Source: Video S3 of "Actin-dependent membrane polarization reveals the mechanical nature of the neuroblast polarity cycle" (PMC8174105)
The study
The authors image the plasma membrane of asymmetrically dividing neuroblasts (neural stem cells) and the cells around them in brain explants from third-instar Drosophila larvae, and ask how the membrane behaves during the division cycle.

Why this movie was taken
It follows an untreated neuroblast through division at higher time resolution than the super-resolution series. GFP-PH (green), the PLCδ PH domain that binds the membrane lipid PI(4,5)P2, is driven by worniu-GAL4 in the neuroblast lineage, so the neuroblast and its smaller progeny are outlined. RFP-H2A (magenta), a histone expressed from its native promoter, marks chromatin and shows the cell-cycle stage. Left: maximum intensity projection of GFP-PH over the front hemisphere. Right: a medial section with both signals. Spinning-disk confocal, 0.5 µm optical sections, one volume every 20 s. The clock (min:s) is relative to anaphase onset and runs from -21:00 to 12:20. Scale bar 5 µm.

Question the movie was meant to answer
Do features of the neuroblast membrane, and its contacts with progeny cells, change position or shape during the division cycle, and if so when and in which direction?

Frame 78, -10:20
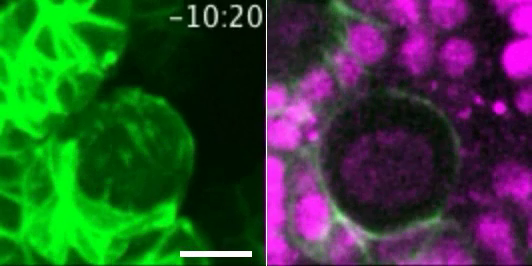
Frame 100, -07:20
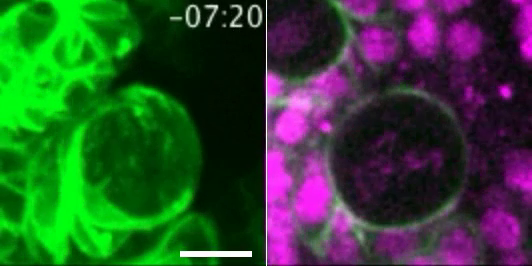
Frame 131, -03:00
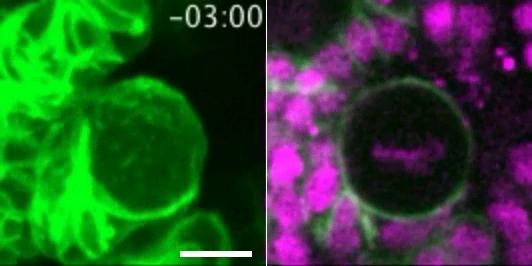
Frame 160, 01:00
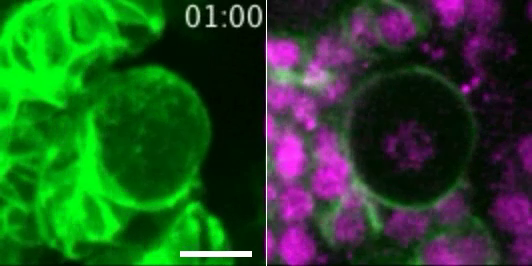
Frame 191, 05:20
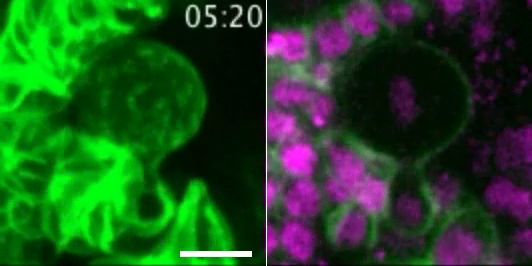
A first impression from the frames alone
Existing membrane folds run to the apical pole, are held through metaphase, then stream back basally in anaphase. Seen: the GFP-PH streaks at mid-surface move apically from about -11:20, before RFP-H2A resolves into strands. They crowd at the apical edge by about -07:00, stay there through metaphase, then spread over the larger cell from about 01:40 while the basal bud forms. Known: cortical actin and Par proteins undergo apical and then basal movement in these cells. Inference: the plasma membrane, or a fold-bearing part of it, is carried with the cortex, so membrane is polarised and depolarised each cycle. This may be the central result of the movie. It would mean the membrane takes part in polarity rather than being an inert backdrop.

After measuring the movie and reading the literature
Membrane patches ride to one pole and back
As a fly neural stem cell enters division, bright patches of its surface membrane travel to one pole, stay crowded there until the chromosomes separate, then spread back over the larger daughter; this is real, and it is the published main result of the movie.

What this movie cannot test comes first: it has no actin or myosin channel, no drug and only the front hemisphere, so it shows movement, not cause.

The movement is real. Bright patches of PI(4,5)P2 marker lie scattered over the neuroblast surface in interphase without consistent motion. From about -13 min they move towards the apical pole, at about 0.5 µm/min between -10 and -7 min. Motion is near zero from -5 to -1 min. It reverses at 0.5-1.5 min, peaks at 1.7 µm/min, and ends by about 9.5 min. The measurement recovers known shifts exactly, and anaphase motion is basal in the lab frame too. Kymographs show continuous lines, one streak was followed over 2.7 µm, and in the separate medial section the apical-pole signal doubles and falls again. Onset and reversal are slightly earlier than the reader wrote.

It repeats in 2 of 2 other cells without actin drug: clearly in a DMSO cell, more weakly in the aPKC cell, where earlier drift is as large as the apical signal. In the one latrunculin cell I measured, patches persist but hardly move after the drug. This meets the reader's test, with a limit: its pre-drug frames are jittery and showed no net apical motion, so the contrast is between cells. The authors report arrest in 15 neuroblasts.

Against the full wording: in metaphase patches merge, so holding is a population statement. Sideways convergence was near null, and the upper left flank did not brighten in the medial section. Rolling remains unlikely because edge and patches move in opposite directions in anaphase. Whether patches are folds, protrusions or lipid domains is untested, and unfolding may contribute to the anaphase spread.

The source paper reports all of this from this same video. Its text gives the phases; Figure 2B-E shows frames, labelled kymograph, counts in five cells and tracks; Figure 2F gives latrunculin. Figure 1 covers other markers and actin, Figure 3 aPKC, Figure 4G and the graphical abstract the model. Related papers describe the actomyosin movement, earlier aPKC flows and an independent PH-domain study with apical protrusions.

Verdict: real, sensibly interpreted and already the published central result. The reader guessed that. The one remnant, whether the outgoing folds are those that came in, cannot be decided here.

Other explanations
1. Whole-cell roll or drift: about 2%. Against: patches move basally in the lab frame in anaphase while the apical edge moves up; the medial-section pole brightens and dims rather than marks merely passing; the lower surface is left depleted; LatA cell lacks it. For or neutral: the convergence test was near null, the upper left flank did not brighten, and the metaphase plate angle wobbles (6-43 degrees early, 6-36 late); the rear hemisphere is not shown.
2. Vanishing and reappearing in place: about 3% as the main cause of the prophase and anaphase shifts; continuous lines and a tracked streak speak against it. Turnover within metaphase is not excluded.
3. Pushing by progeny arms: about 5%. Contacts do move up, but domains on the free right side move too; the authors argue likewise.
4. Unfolding/stretching of the apical cap contributes to the anaphase spread: about 50% as a partial contribution; not separable here.

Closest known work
Nearest: PMC8174105 (source, opened): same cell, phases, directions and tracks. Nothing of substance is left as new.
PMC8641948 (passages read): apically directed cortical actomyosin movement reversing shortly after anaphase onset; cortex rather than membrane, and supplies the driver the reader inferred.
PMC6524966 (passages read): aPKC patches flow apically, hold about 4 min, then spread to the furrow; protein rather than membrane.
PMC10331462 (opened): PH domains change flow direction as previously reported; apical PH signal rises to metaphase and falls in anaphase (n = 10); stresses formation and loss of apical protrusions.
PMC5680339 (abstract only): basally directed anaphase myosin flow.
LaFoya and Prehoda 2023, Dev Cell: seen only as a citation, not found in the open library, not read.

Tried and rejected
Dense optical flow and a threshold edge finder failed (the edge jumped to the neighbouring cluster); replaced by arc fitting and patch matching. The first LatA/DMSO analysis used wrong clip boundaries because the file is thinned to every second frame; redone in a check. Sideways convergence was near null. Following single folds through metaphase failed. Early S5 motion is dominated by drift.

